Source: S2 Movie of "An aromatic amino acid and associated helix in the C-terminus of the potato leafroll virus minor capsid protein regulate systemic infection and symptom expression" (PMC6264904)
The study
Potato leafroll virus (PLRV) is an aphid-transmitted virus limited to the phloem. Its minor capsid protein, the readthrough protein (RTP), is a C-terminal extension of the coat protein. The authors delete or change short stretches near the RTP C-terminus and test virus accumulation, movement, symptoms and where the protein sits in cells.

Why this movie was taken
It shows the wild-type protein in the presence of replicating virus; another movie shows a version lacking five amino acids. Mature (source) Nicotiana benthamiana leaves were co-infiltrated with Agrobacterium carrying GFP-RTP (wild-type sequence, 35S promoter) and a full-length infectious PLRV clone, and imaged by confocal microscopy 3 days later. Green is GFP-RTP, the only marker. Single panel, 117 frames; frame interval and duration are not stated. Scale bar 20 µm. White arrows were added by the authors to point out GFP-labelled bodies, which they call inclusion-like bodies.

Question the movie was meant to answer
Where in the cells is GFP-RTP found when the virus is present, and does its distribution change over time?

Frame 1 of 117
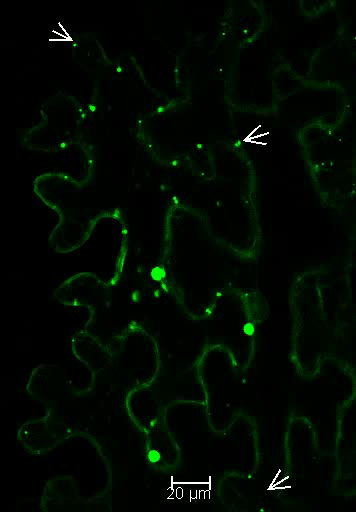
These are lobed pavement cells of the leaf epidermis, each with a large central vacuole that presses the cytoplasm into a thin layer against the wall. In such cells, actin and myosin normally stream organelles through this layer and along strands crossing the vacuole. PLRV normally stays in the phloem, but Agrobacterium delivers its genome directly to these cells. There the virus can supply its own replication, coat and movement proteins, plus untagged RTP, alongside the 35S-driven GFP-RTP. The movie asks where wild-type RTP goes in that setting and whether its pools are fixed or mobile.

At the start, GFP-RTP occupies at least two pools. A dim one outlines the cells, consistent with peripheral cytoplasm, though membrane association cannot be excluded; the vacuoles are dark. The other is concentrated in bodies, from puncta of about 1–2 µm along the cell margins to a few round ones of 6–7 µm. These probably represent protein aggregating or being recruited to a compartment, but overexpression could contribute, and GFP alone cannot show whether they contain virions. A faint disc beside one large body may be a nucleus, with little GFP-RTP. Signal strength differs between cells, as expected from uneven transient expression. Mobility cannot yet be judged.

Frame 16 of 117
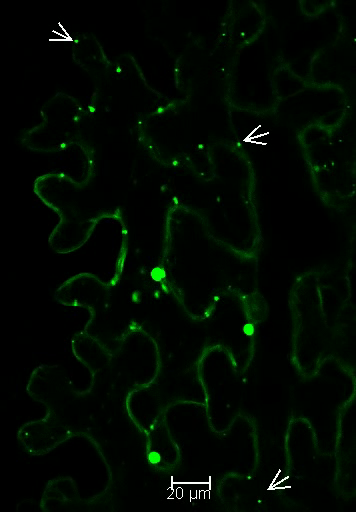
Some of the smaller GFP-RTP bodies are mobile, while the largest are almost stationary. The body near the lowest arrow moves roughly 4–5 µm further into view, the one at the upper-left arrow shifts about 2 µm along its cell margin, and one of a small group in the upper-left cell separates from its brighter neighbour by a few micrometres. Cell outlines and adjacent puncta hold their places, so drift of the leaf cannot explain this.

The small bodies are probably carried by cytoplasmic streaming or actin–myosin transport in the thin cortical layer, though short steps could also be diffusion. The 6–7 µm bodies barely move, perhaps because they are too bulky for that layer or are anchored. At the middle arrow, a close pair now appears as one spot. The dimmer partner fades in place over the last few frames and the brighter one gains no signal, so the partner has probably slipped out of the focal plane rather than fused. The dim peripheral pool keeps its distribution, so bodies are relocating without obvious net redistribution of RTP.

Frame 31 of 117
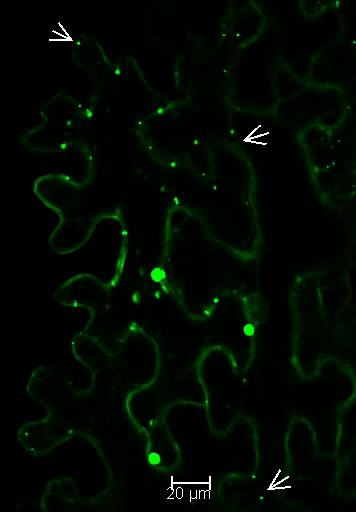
Small GFP-RTP bodies keep travelling independently through the cytoplasm, while the three largest stay essentially in place. At the middle arrow, the faded partner reappears beside its neighbour, the two draw apart by a few micrometres, and then the partner dims and is lost while the other moves on. The remaining body is no brighter than it was before, so one body left the focal plane and the pair did not fuse. That body ends about 7 µm along the cell margin from the previous spot, then almost stalls. A body in the cell interior shifts 6 µm more gradually and brightens, probably as it enters the focal plane, and another moves about 3 µm. Neighbouring puncta at the margins hardly move.

These differing speeds and directions suggest individual attachment to, and release from, moving cytoplasm or actin tracks, although motor transport is not shown directly. A thin GFP-RTP-labelled strand becomes visible inside a lobe, consistent with a cytoplasmic strand remodelling around the vacuole or moving into focus. The peripheral pool otherwise persists, with no clear transfer of RTP between pools.

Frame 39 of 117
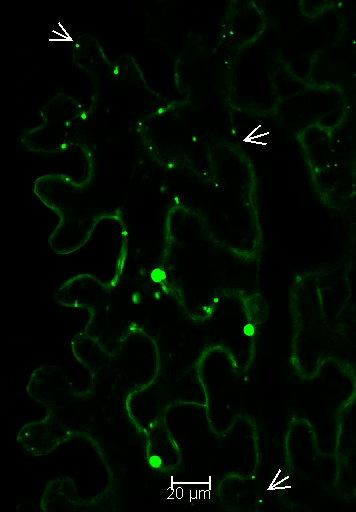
GFP-RTP bodies keep shifting in short, separate steps, with no long runs, and one of the large bodies now moves too. The lowest 6–7 µm body shifts about 1.5 µm deeper into its lobe, mostly over about four frames early on, while the surrounding cell outline and the other two large bodies hold still. This qualifies the earlier impression that large bodies are fixed: at least this one can yield, probably nudged by flowing cytoplasm or by slack in whatever tethers it.

Among the smaller bodies, a bright one in the upper-left cell moves about 3 µm and two near the top move 3–4 µm, while the body at the middle arrow stays nearly stalled. The clump along the central cell margin resolves into separate spots, so it is probably a cluster of distinct bodies that can rearrange, although a focus change could also separate them. The peripheral pool is unchanged, giving no sign that RTP is moving between it and the bodies.

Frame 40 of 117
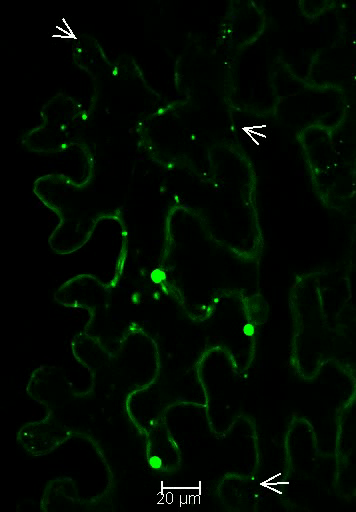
Small GFP-RTP bodies are displaced by about 2–4 µm from the previous frame, while the three 6–7 µm bodies and most puncta along the cell margins stay put. The arrows and scale bar are redrawn here, and the cells change about as much as they do over eight ordinary frames, so a stretch of recording is probably missing and these are not sudden bursts. The body at the middle arrow, nearly stalled earlier, lies about 2 µm further along the cell edge, so its pause was reversible. The one at the upper-left arrow has shifted nearly 3 µm, another in the interior of the upper-left cell about 3 µm, and the lower of the pair at the bottom arrow 3–4 µm.

The displacements point in different directions beside stationary neighbours, which argues against drift. Resumed movement after a pause fits intermittent attachment to actin–myosin transport or to streaming cytoplasm, although diffusion could contribute. The peripheral RTP pool and the faint presumed nucleus look unchanged, so whole bodies are being relocated with no visible exchange between pools.

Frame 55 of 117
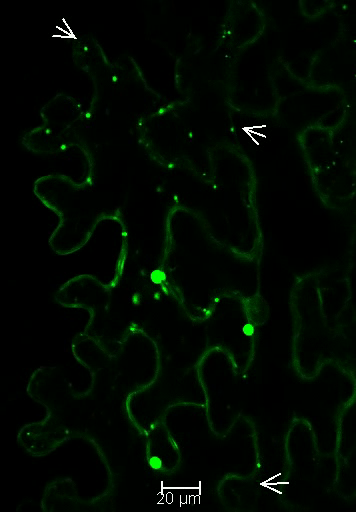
Small GFP-RTP bodies now make sustained runs that end in arrest, longer than the short steps seen so far. In the upper-left cell, an interior body travels about 8 µm at a fairly even pace, then stops for the rest of the interval. Such steady one-way movement favours streaming or actin–myosin transport over diffusion; for organelles in these same epidermal cells, linear runs are read as steps along actin and the wiggling between them as pauses (PMC13680970). A faint strand is visible nearby, possibly the cytoplasm carrying it.

Below, a body arrives on the inner curve of a lobe and holds there; a second then covers about 11 µm along the margin and joins it, leaving one bright spot. The pair at the lowest arrow also draws together, after which one brighter body lies 9–10 µm farther along the wall. It carries roughly the two bodies' combined signal, so they have probably joined or stacked, and loss of one from focus is less likely. Whether they fused into one body cannot be resolved.

The 6–7 µm bodies and the peripheral RTP pool show no clear change.

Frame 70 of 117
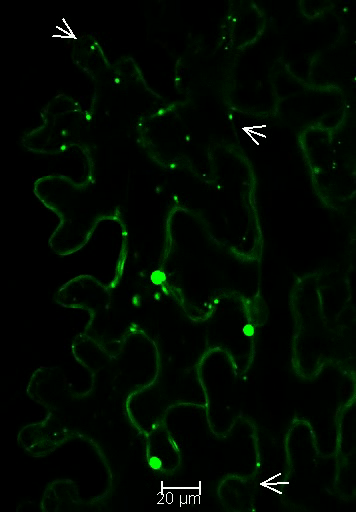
Small GFP-RTP bodies pause, run again and can reverse, and one probably leaves a larger neighbour. In the upper-left lobe, the interior body waits, then turns back and moves about 8 µm, mostly within six frames, towards where its earlier run began. Steady bulk flow in one direction would not do this, so a switch of track or of local flow is more likely. Along the margin of the central cell, a body covers about 17 µm: it hardly moves at first, runs within about eight frames and then slows. At the middle arrow, the body likewise waits, then shifts about 7 µm toward a wall junction. These bursts fit actin–myosin transport or local streaming with intermittent tethering better than diffusion alone.

Also in the upper-left cell, a small body appears against a stationary brighter one, then moves about 6 µm away along a thin GFP-RTP-labelled strand that comes into view across the lobe, probably a cytoplasmic strand acting as its route. It could have detached, or simply passed by, so contact between bodies need not mean fusion. By contrast, the brighter body near the lowest arrow stays single and still, compatible with lasting association, though not proof of it.

The three largest bodies and the peripheral pool remain essentially unchanged.

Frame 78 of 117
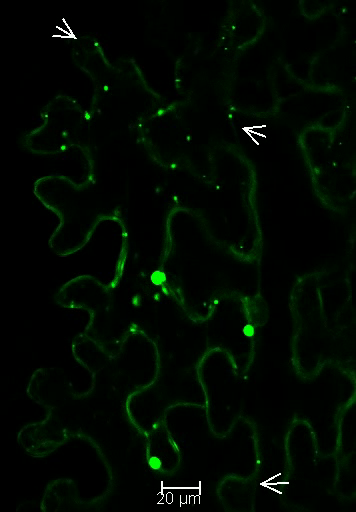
The virus-loaded epidermal cells keep moving small GFP-RTP bodies in brief, directional bursts. In the upper-left lobe, the small body that moved away from its brighter neighbour appears to continue about 15 µm across the lobe. It starts slowly, covers roughly half the distance in one quick step, then arrests at the far margin while the neighbour stays put. That supports separability, through either release or passing contact. The lobe's interior body, which had just run back, now stays parked, whereas another bright body just outside the lobe creeps at first, moves about 7 µm within three frames and stalls. Local transport by actin–myosin or streaming probably switches on and off at each body.

At the upper-left arrow, two adjacent spots become one, compatible with fusion, overlap or focal loss. The bodies at the other arrows barely move, and several tiny puncta in the lower-left and right-hand cells shift or leave view. The largest bodies and the peripheral RTP pool persist unchanged, so movement still relocates bodies without visibly redistributing RTP between pools.

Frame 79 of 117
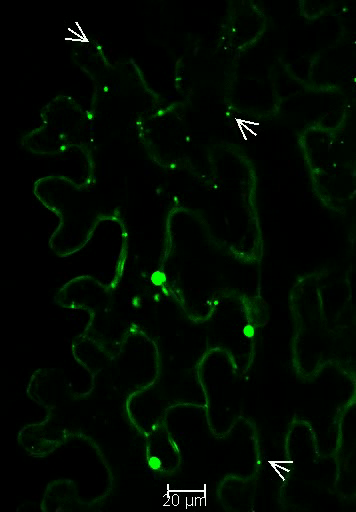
Small GFP-RTP bodies are displaced by short, uncoordinated distances, while the 6–7 µm bodies, the presumed nucleus and the peripheral RTP pool stay as they were. The arrows and scale bar are redrawn, and the cells change about as much as they do over seven ordinary frames, so a stretch of recording is probably missing here too and no burst of movement should be read into it. The body at the upper-left arrow has moved about 2.5 µm along its cell margin and the one at the middle arrow about 1.5 µm, whereas the body at the lowest arrow holds still. A tiny body in a lobe of the central cell has moved about 3 µm to its margin. This fits intermittent actin–myosin transport or streaming, with some bodies tethered.

Two sites in the central region now show close pairs where one spot dominated, and new puncta appear in the upper-left and right-hand cells. Separation, arrival or a focus change during the missing stretch could explain these.

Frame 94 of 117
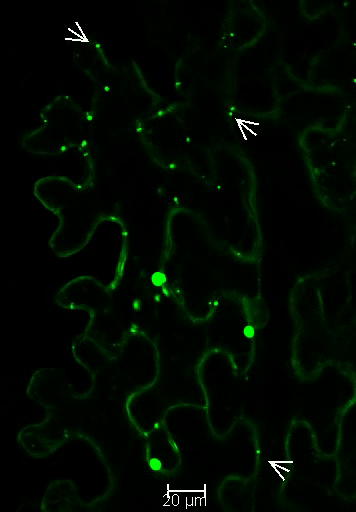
GFP-RTP bodies sharing one stretch of margin in the upper-left lobe move on separate schedules, suggesting that transport is controlled body by body. One shifts about 9 µm onto the lobe margin at the very start, following a faint strand, and then stalls. The interior body creeps, then speeds up, covering about 11 µm in all and stopping within 5 µm of it. A third moves about 5–6 µm along the margin, mostly late. Uniform streaming would carry neighbours together, so intermittent attachment to actin tracks or local flow is more likely, although two cells meet along this wall and each body's cell cannot be identified.

The body at the lowest arrow, long stationary, steps about 5 µm and stalls again, so its tethering is reversible. On the central margin, several spots draw into one bright spot while their total signal stays about the same, which fits clustering of the same bodies. At the middle arrow, the dim spot at the wall junction brightens to match the body parked 2–3 µm from it, by arrival of material or a focus change.

The 6–7 µm bodies and peripheral RTP pool persist, with no visible exchange between pools.

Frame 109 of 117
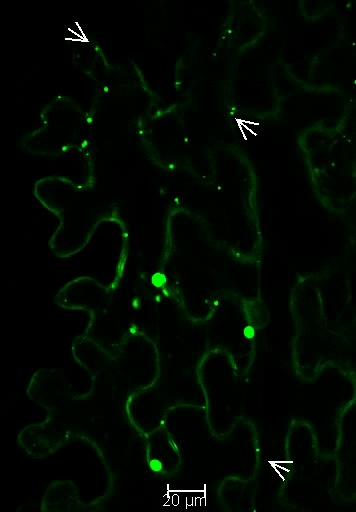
Transport of small GFP-RTP bodies has quieted in much of the tissue but continues at a few sites, so it still seems to be controlled locally. The bodies that had run along the upper-left lobe margin now stay parked, as does the pair at the middle arrow, which holds 2–3 µm apart without merging. Above that pair, a loose group spreads: one small body moves about 7 µm away, slowly at first and then faster, while its neighbours shift only 1–2 µm. Another slides about 4 µm over the top of the upper-left lobe. Beside the lowest large body, a small one rests and then moves about 3 µm toward the wall junction along a thin GFP-RTP-labelled strand bridging the neck of the lobe, probably a cytoplasmic strand. These late starts next to stalled bodies fit intermittent engagement with actin–myosin or local streaming, with tethering between runs.

An irregular clump on the central margin becomes rounder but loses some signal, so departure or defocus of one part explains it better than coalescence. A neighbouring body, round since the start, begins to fade and lose its sharp edge. The 6–7 µm bodies and peripheral RTP pool are unchanged.

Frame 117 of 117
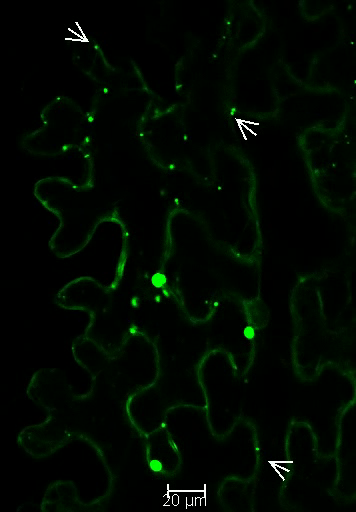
Transport of small GFP-RTP bodies stays quiet and local to the end. Above the middle arrow, one body in the loose group waits, then moves about 4–5 µm away along the margin, mostly late, while its neighbours hardly move. In the upper-left cell, one body shifts 2–3 µm along a lobe. A two-part cluster there becomes a compact spot about 3 µm from its start, with a fainter spot beside it, suggesting separation, although focus loss could look the same. The pair at the middle arrow is about 2 µm apart and still has not merged, so prolonged closeness does not necessarily lead to fusion. This supports intermittent actin–myosin or streaming transport with tethering, but neither was tested here.

On the central margin, the body that had been round since the start loses its compact form: its peak signal falls by almost half while other puncta keep theirs, leaving irregular patches along the wall. It may be dispersing, or sliding out of the focal plane as the cytoplasm around it shifts; the frames cannot separate these.

The 6–7 µm bodies and peripheral RTP persist. Over the movie, the small bodies change position far more than RTP changes its overall distribution between pools. The bodies' virion content, and whether virus is needed for their movement, cannot be judged from this GFP signal alone.

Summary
In these epidermal cells, GFP-RTP forms a dim layer along the cell margins, probably peripheral cytoplasm, and bright bodies ranging from puncta of 1–2 µm to three round bodies of about 6–7 µm. Many small bodies move stop-and-go, with short shifts in frames 1–39 and runs of 8–17 µm in frames 40–94. Movement is sparser after about frame 94, but no more so than in much of the first 20 frames. Neighbours start and stop independently, one body runs 8 µm out and then 8 µm back (frames 40–70), and some follow thin labelled strands. This suggests intermittent attachment to actin–myosin transport or local streaming, although neither was tested. The tissue drifts uniformly by about 2 µm; relative to it, the three largest bodies shift only about 0, 1 and 3 µm. Bodies meet and separate. Fusion is unproven, and one apparent merger (middle arrow, frames 14–16) was loss of a partner from focus. Arrows are redrawn at frames 40 and 79, where the cells jump by about seven or eight frames' worth of change, so stretches of recording are probably missing. I compare movement within the three parts and give no speeds.

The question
The movie answers this partly. With infectious clone supplied, wild-type GFP-RTP lies at the cell periphery and in bodies of mixed size, with little signal in the presumed nucleus (frames 1, 39, 117). Its distribution changes locally: small bodies relocate, as in frames 40–55, 55–70 and 79–94, while the largest bodies and peripheral pool persist. No net transfer between pools is visible, though slow exchange could go unseen, and one small margin body fades near the end (frames 106–117), by dispersal or loss of focus. Without other markers, the movie cannot identify the peripheral compartment, the bodies' contents or which cells are infected. The companion movie of the five-amino-acid deletion, also with virus, likewise shows bodies, some moving along cytoplasmic strands, so those residues are not strictly needed for motility. Neither movie is virus-free, so virus cannot be shown to cause the pattern or movement. These are also epidermal cells, not phloem.

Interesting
1. Small bodies travel while the 6–7 µm bodies barely move (frames 1–117). Size may limit transport, or large bodies may be anchored or belong to another compartment. I am confident of the difference but not its cause. In such cells, speeding up one organelle can also move others indirectly (PMC13680970), so the bodies need not carry motors. Latrunculin or dominant-negative myosin XI, with an actin marker, would test transport; FRAP would test whether large bodies exchange RTP.

2. Some margin puncta stay at fixed sites while others pass, such as one on the left-central cell's wall, which moves only with the tissue from frame 1 to 117. They could be docked at plasmodesmata, which would matter for virus movement, or simply be immobile aggregates. I am fairly sure they stay put; docking is a guess. Callose staining or a PDLP marker would test it.

3. Encounters end differently. The middle-arrow pair sits 2–3 µm apart without visibly merging (frames 79–117), whereas the lowest-arrow pair becomes one body with about their combined signal that stays single (frames 50–78). Bodies may be membrane-bound, tethered or solid-like in some cases and able to join in others. Confidence is low, because vertical separation is unknown. Fast z-stacks, photoconvertible RTP and electron microscopy would help.

